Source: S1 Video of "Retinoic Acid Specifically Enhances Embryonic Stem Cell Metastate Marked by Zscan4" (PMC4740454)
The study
The authors ask how differentiation-inducing culture conditions, including retinoic acid (RA, 1.5 µM), affect a small, fluctuating subpopulation of mouse embryonic stem cells (ESCs) marked by Zscan4 expression, and how that subpopulation relates to cells expressing Gm12794, a Prame family gene.

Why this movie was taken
To follow reporter expression in living cells. Single panel: transmitted light merged with fluorescence. Green is Emerald, driven by the Zscan4 promoter. The caption names only this reporter, but the colours in the file fit the double-reporter line, in which the Gm12794 promoter also drives Strawberry (red-orange); cells with both signals would look yellow to orange. These are promoter reporters, so they label expressing cells, not the location of the Zscan4 or Gm12794 proteins. The text links the movie to RA experiments, but the medium is not stated in the caption; culture in RA is likely, not certain. Frame time 30 min, 11 frames; no printed clock or scale bar.

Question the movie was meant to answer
How do the reporter signals in individual cells behave over time, and how, if at all, are the two signals related?

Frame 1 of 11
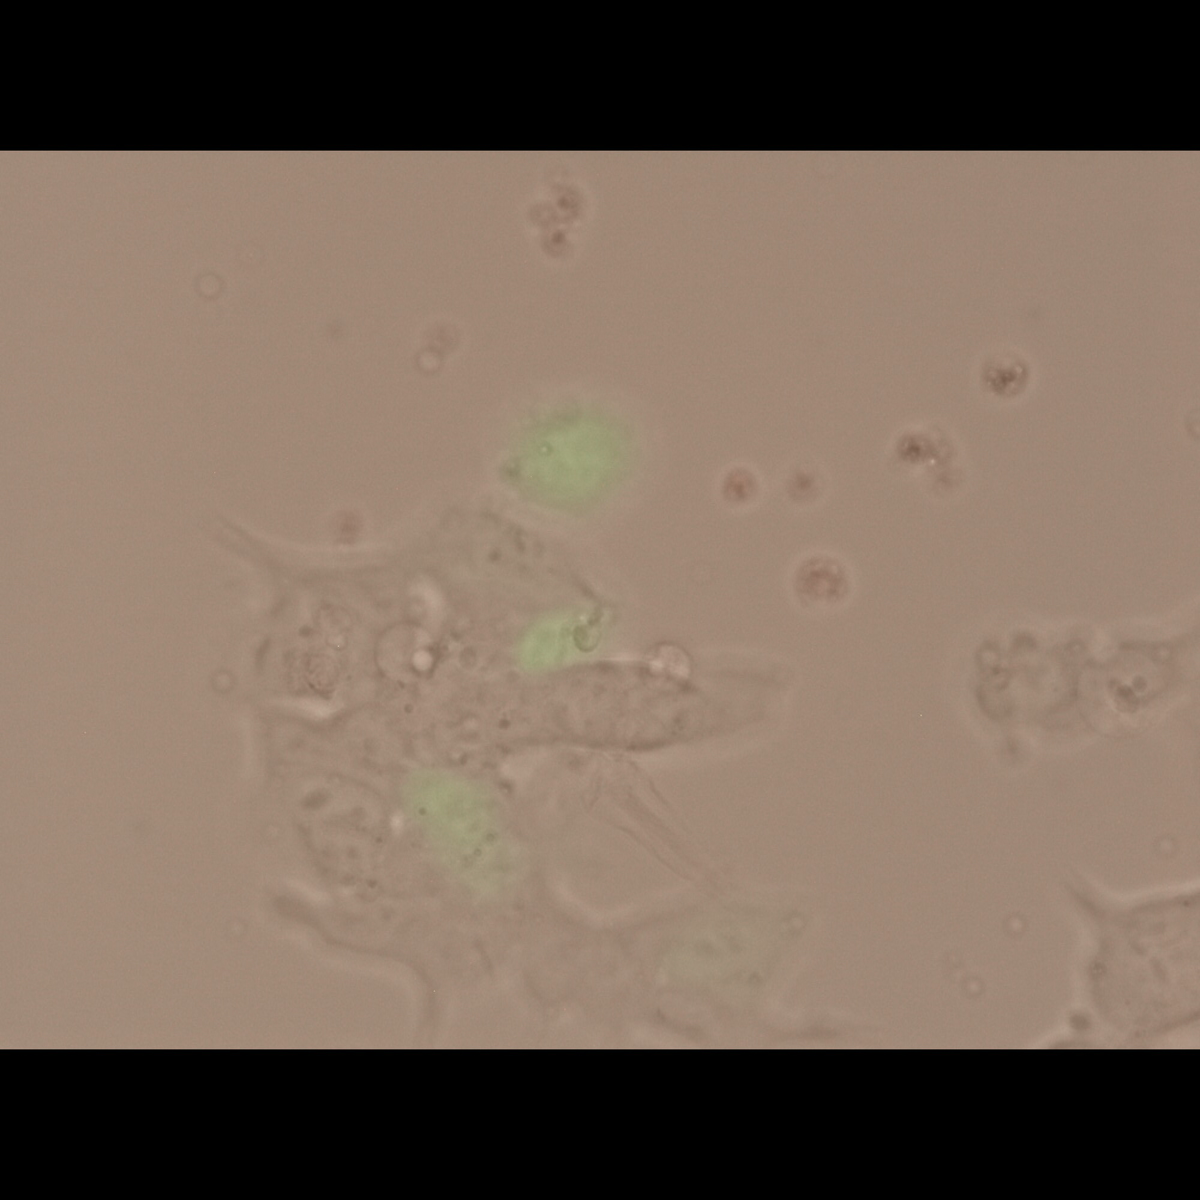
Mouse ESCs pass individually in and out of a rare state in which the Zscan4 genes switch on. In other ESC studies, only a few percent of cells are in this state at once; it is transient, overlaps partly with the expression of two-cell-embryo genes, and is linked to telomere maintenance [PMC4834046]. Gm12794 RNA was found in only a small fraction of Zscan4-positive cells [PMC3879232]. Here the Zscan4 promoter drives Emerald, and the Gm12794 promoter probably drives Strawberry, so the movie can test whether the two promoters fire in the same cell, and in what order. Both reporters lag their promoters: the fluorescent protein must be made and mature, and it may persist after transcription stops.

At the start the colony is already mixed. Three cells carry clear Emerald, one at its lower edge is faint, and their neighbours show none, so Zscan4 activity is set cell by cell rather than across the colony. The faint cell could be switching on or fading; one frame cannot tell. No cell shows Strawberry; the reddish small round bodies are probably dead cells or debris. Most cells are flat, with drawn-out protrusions, unlike a compact naive colony, which fits RA-driven differentiation but could also reflect sparse plating. The top positive cell is rounded and stands just clear of the colony, so it may be loosely attached; its blur says little, because the whole frame is softly focused.

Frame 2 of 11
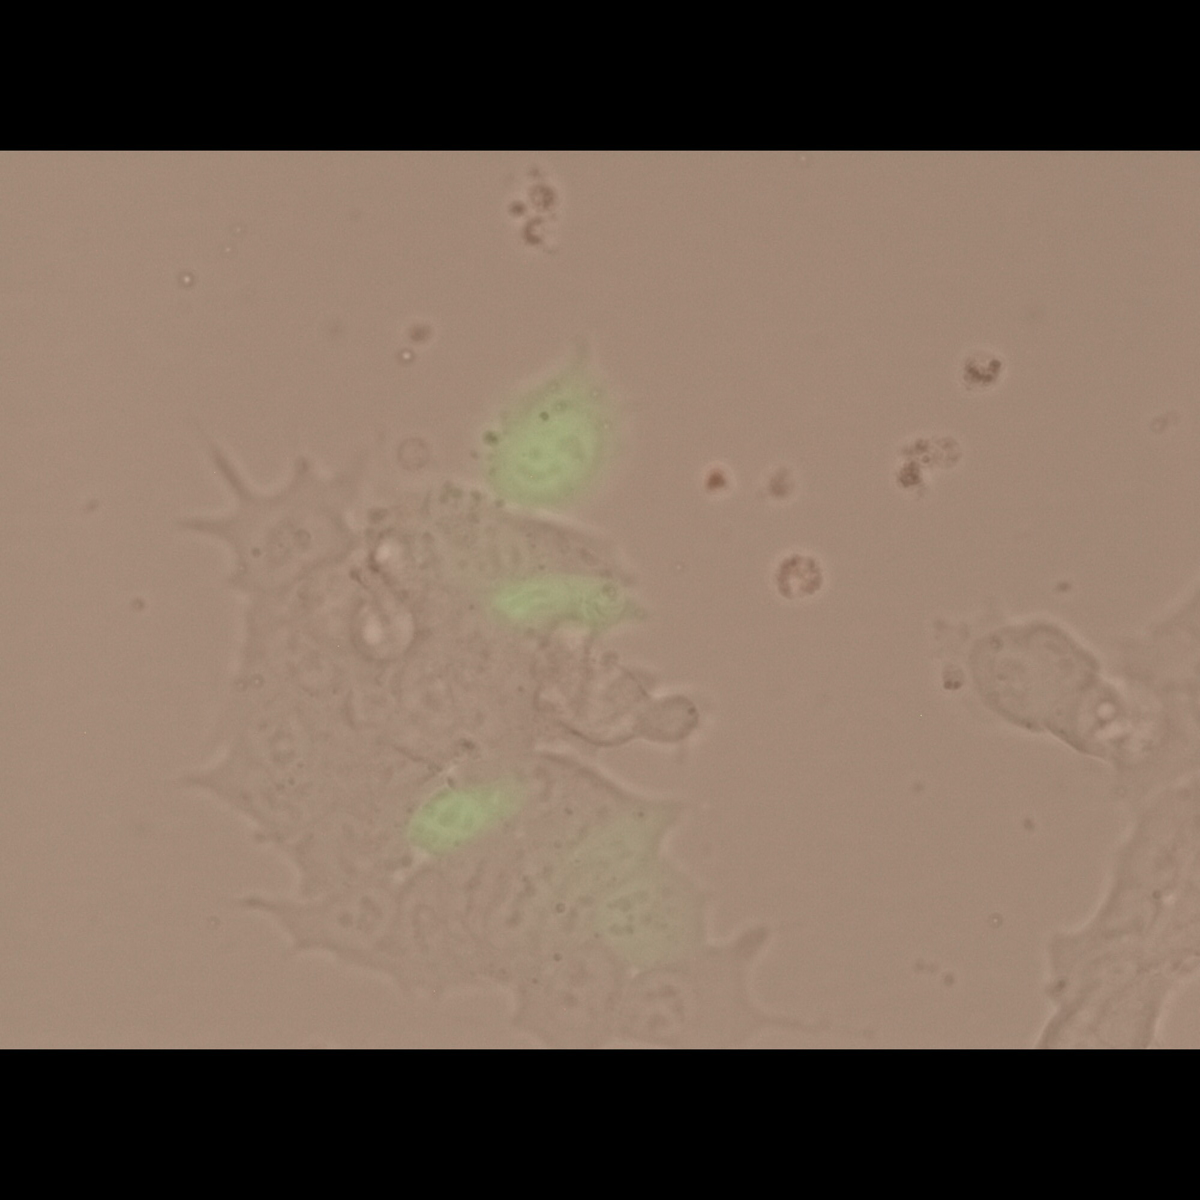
The colony remodels faster than its reporter state changes. Within 30 minutes the long arm on its free side shortens to a rounded lobe, the thin strands beneath it are gone, and the opposite margin now carries sharp, spiky protrusions. This probably reflects actin-driven protrusion and contraction as the cells adhere and crawl.

Judged by their relative positions, the same three cells remain clearly Emerald-positive, and the faint lower one is still dim, so no cell has plainly switched on or off. The middle positive cell stretches out. The lower one looks brighter, but its total Emerald barely changes while its bright area nearly halves, so contraction is concentrating existing protein rather than new Zscan4 promoter activity adding much. The top cell now shows a pointed extension and meets the colony, so it is attached.

A flat cell between the two upper positives has a very weak haze of Emerald, close to the detection limit. It could be early or residual reporter, or spillover from its bright neighbours, and it carries no measurable Strawberry.

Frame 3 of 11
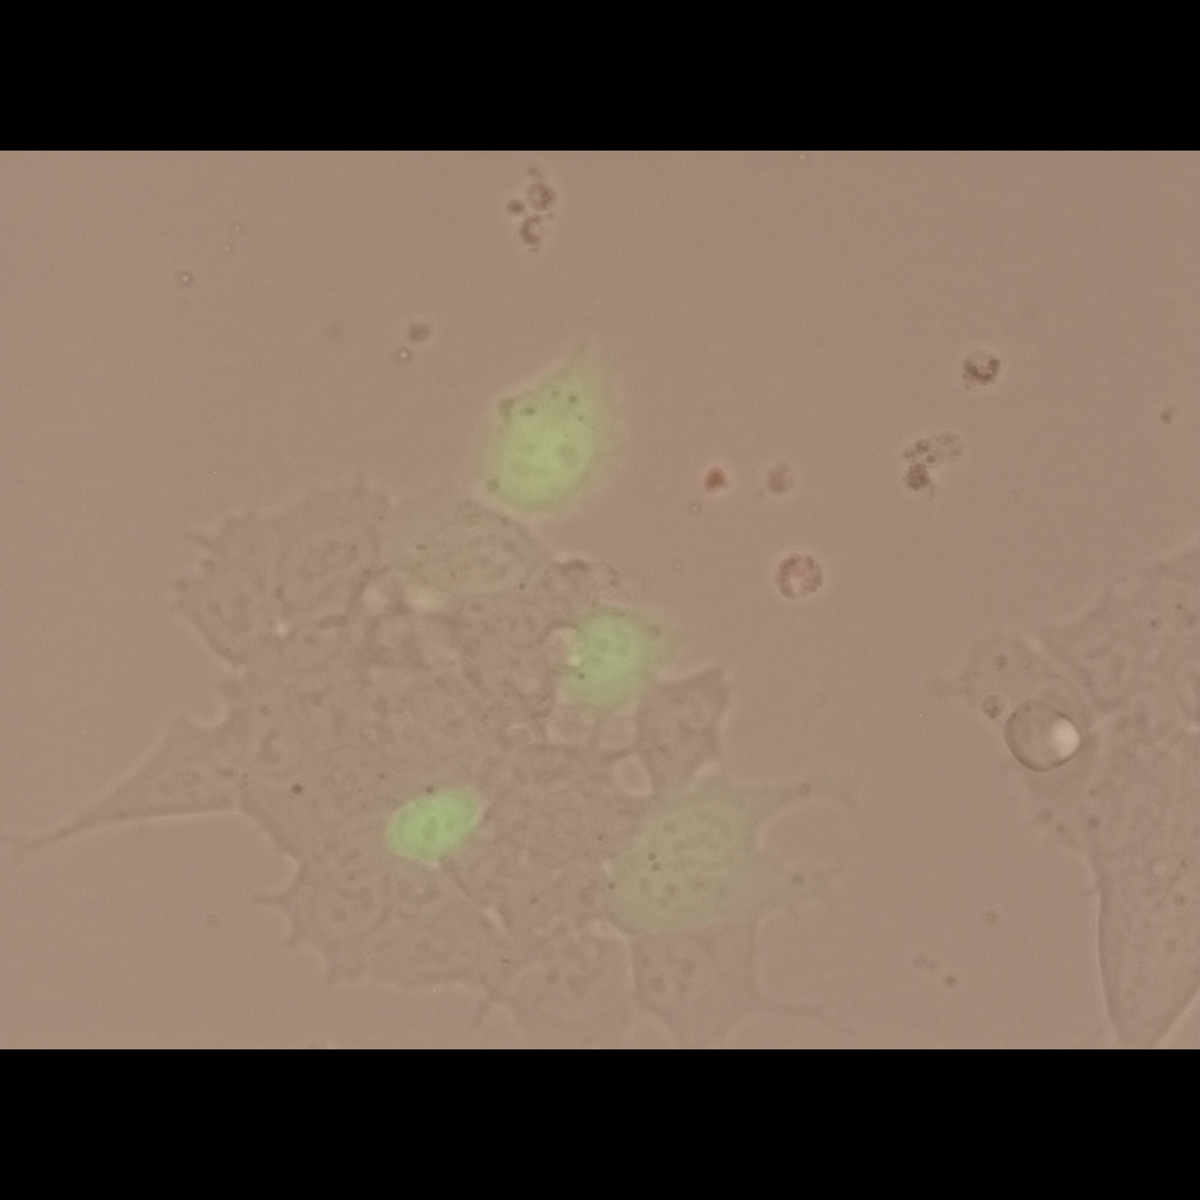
The Zscan4 state is graded between cells, and its reporter is building up. Total Emerald nearly doubles in the middle cell and rises by about half in the lower bright cell, so promoter output, past or present, is still adding mature protein beyond what shape change would concentrate. The dim lower cell also brightens, by about half in its centre, as it spreads and extends pointed protrusions from the colony's free edge, which favours a cell still accumulating reporter over one fading. The weak haze beside the top cell now fills one flat cell up to its border, so it is genuine low-level Emerald rather than spillover.

The Gm12794 promoter gives its first measurable sign in the top cell. A small Strawberry signal appears over strong Emerald there, while the middle, lower and dim cells carry Emerald with none, so the warm background does not explain it. Because Strawberry must mature, transcription probably began earlier. The flat cell is still too weak to call.

Meanwhile the middle cell rounds up from its stretched form, and the colony withdraws its rounded lobe and extends a long, tapering process on the opposite side, so these cells remain highly motile.

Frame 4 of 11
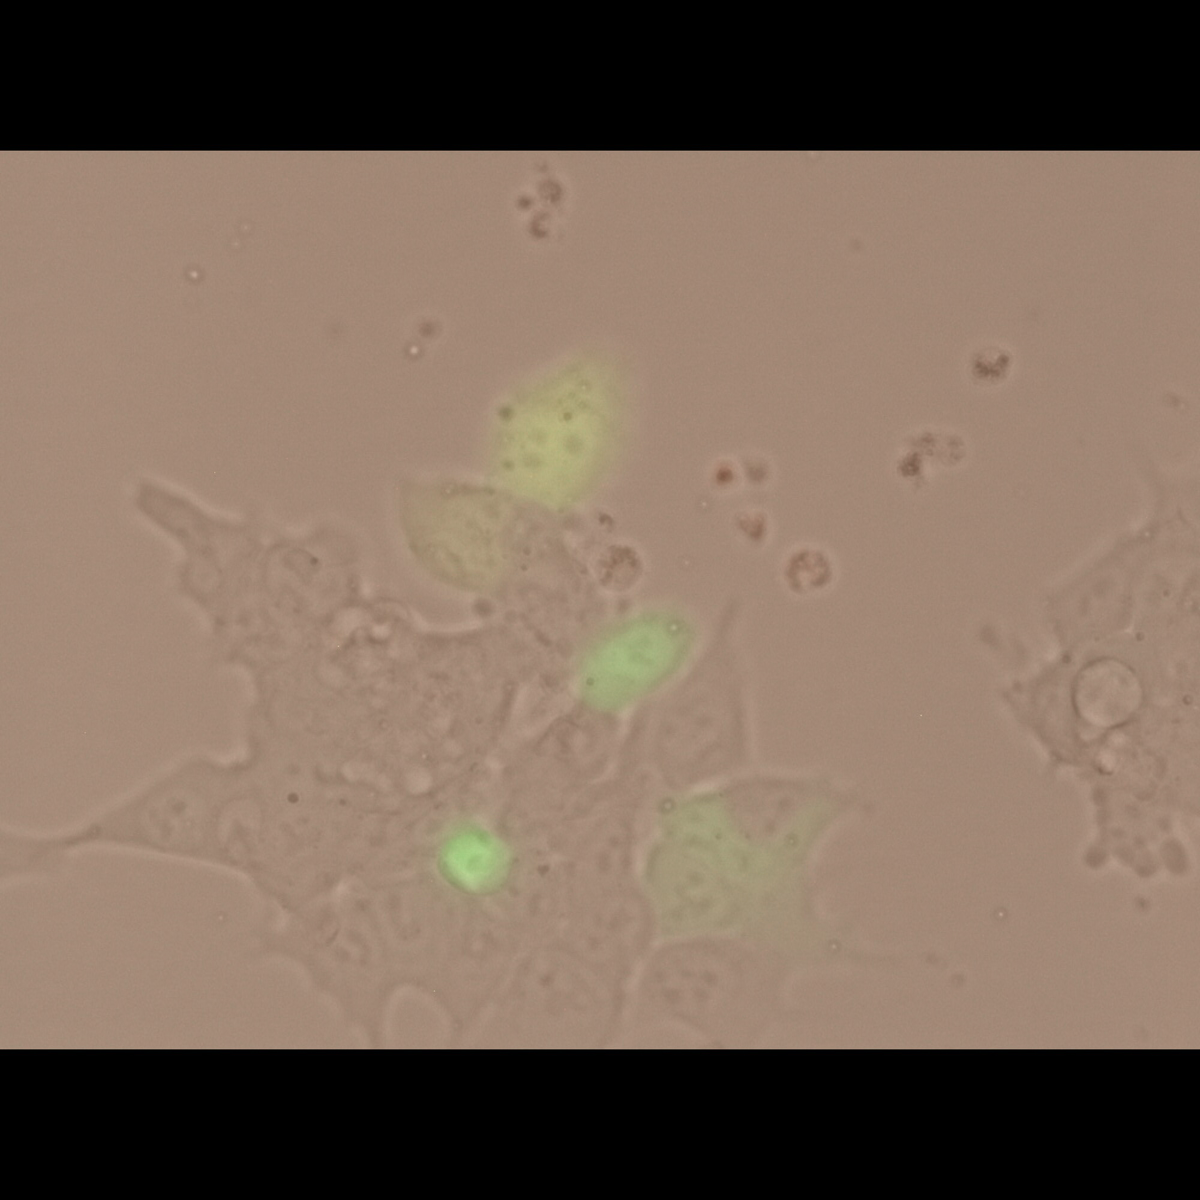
The Gm12794 promoter has probably become active in a cell where Zscan4 was already on. The top cell's Strawberry more than doubles, turning its signal into a clear Emerald-Strawberry mix, while the middle and lower bright cells stay Emerald-only in the same frame, which argues against a change in overall colour balance. Its Emerald signal does not drop, so the shift comes from added Strawberry rather than from fading Emerald. Transcription must have begun before this interval. This suggests Zscan4 first, Gm12794 second.

The flat cell beside it now shows a weaker version of the mix, gaining both reporters together. The dim lower cell gains a little Emerald and carries no Strawberry, and the middle cell's total Emerald rises by nearly a third, so Emerald accumulation alone does not bring Strawberry with it.

The lower bright cell rounds up further. Its bright area almost halves while its total Emerald rises only slightly, so most of its brightening is concentration. It may be preparing to divide, detaching or dying; no chromosomes or cleavage are visible. Around them the colony keeps remodelling, opening a gap between the flat cell and its former neighbours.

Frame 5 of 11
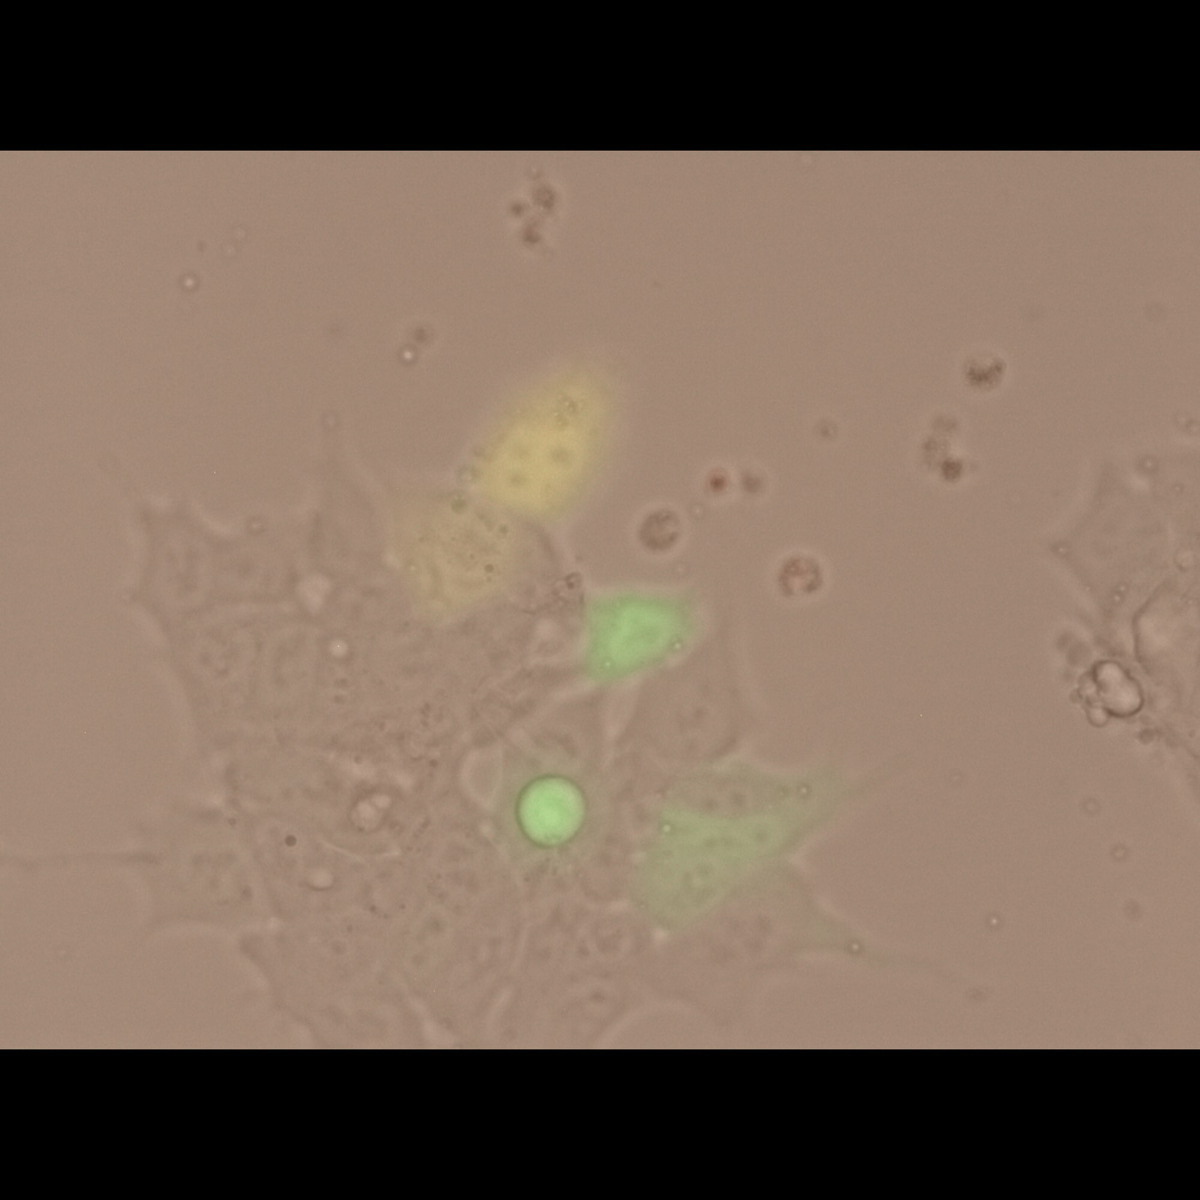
Gm12794 promoter output is probably still accumulating as Strawberry in the top cell, where the Strawberry signal doubles again while the Emerald signal holds level. The changing balance therefore reflects Strawberry gain; fading Emerald is not needed to explain it, although spill of Strawberry into the Emerald display could mask a small fall. Its flat neighbour also doubles its Strawberry at a much lower level, so the balance between reporters can change similarly in strong and weak expressers. They could be recently divided sisters, but no division was seen. The middle cell goes the other way, adding roughly a quarter more Emerald and no Strawberry, so Zscan4 activity is not followed by Strawberry on a shared schedule.

The compact lower cell, if I have followed it correctly, has become a smooth sphere displaced toward the middle cell. Mitotic rounding, detachment and early death all fit. No chromosome plate is visible, and the absence of blebs argues only against late apoptosis; in other ESC imaging, cells with strong Zscan4 reporter signal were prone to die [PMC4834046]. The dim lower cell gains Emerald while spreading. The gap beside the flat cell has closed, so that separation was temporary.

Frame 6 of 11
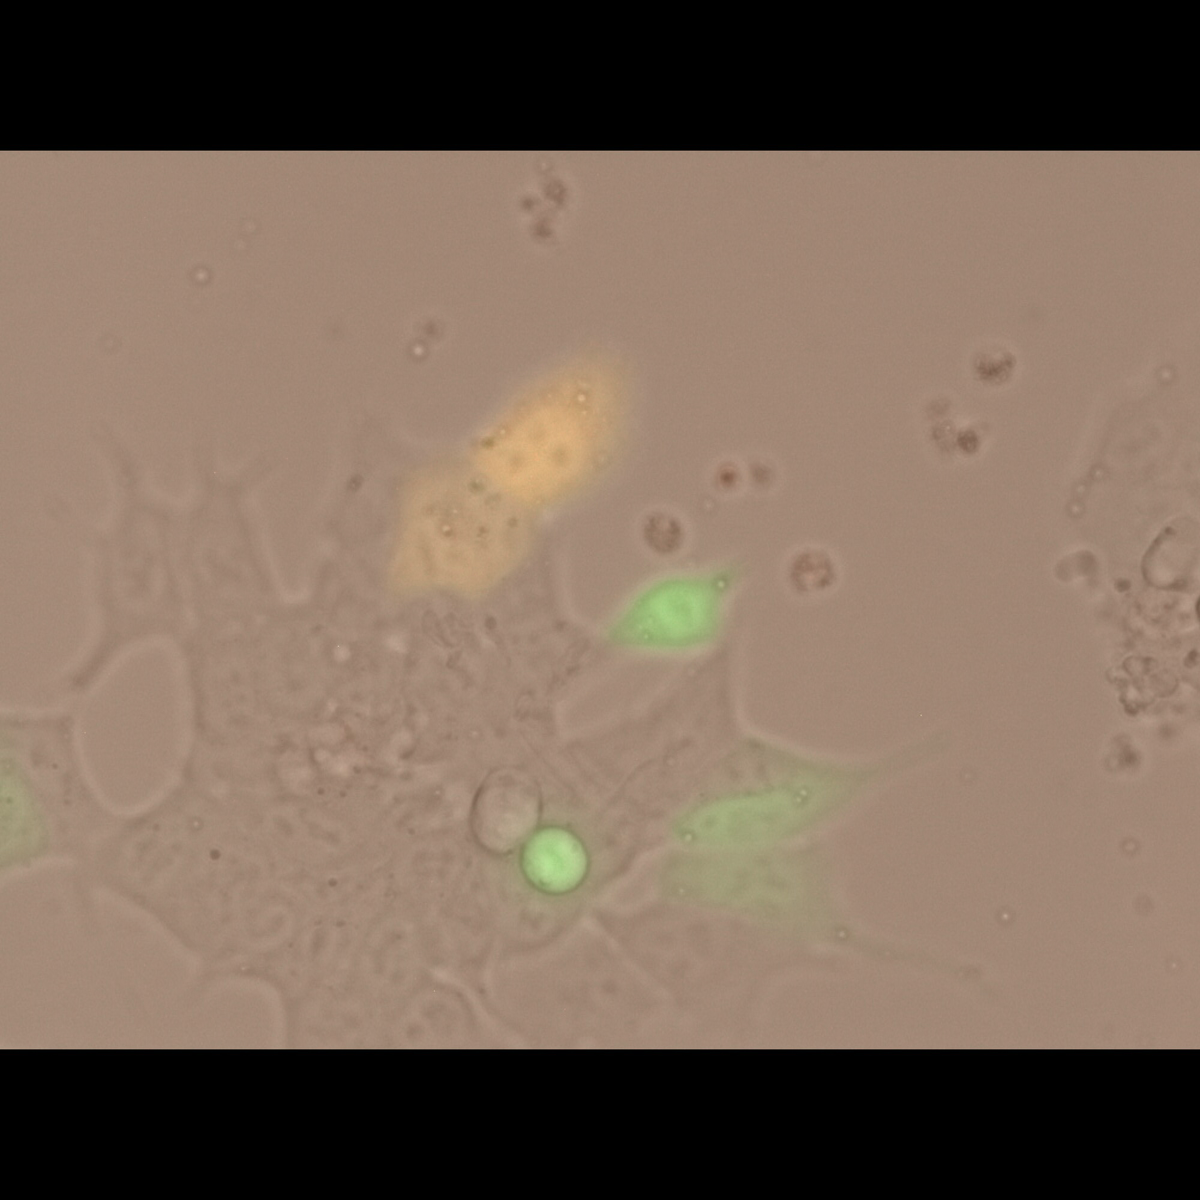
The top cell and its flat neighbour now both look Strawberry-dominated, so Gm12794 promoter output is probably still accumulating while Emerald's share declines. The flat cell becomes clearly brighter as it shifts, which fading Emerald alone would not explain. The middle cell keeps strong Emerald as it draws into a spindle, so the change is specific to this pair. Their matched timing fits shared ancestry or a shared local cue, but neither is shown.

The smooth Emerald sphere remains undivided, without a visible chromosome plate, so mitotic rounding is possible but less secure; detachment or death remains open. The unlabelled rounded body now touching it is unlikely to be its sister, which should have inherited Emerald.

What I called one dim lower cell now looks like two overlapping cells with unequal Emerald. Another weakly Emerald-positive cell appears at the far left edge, probably having crawled into view rather than switched on. Nearby, the colony pulls apart around a rounded gap.

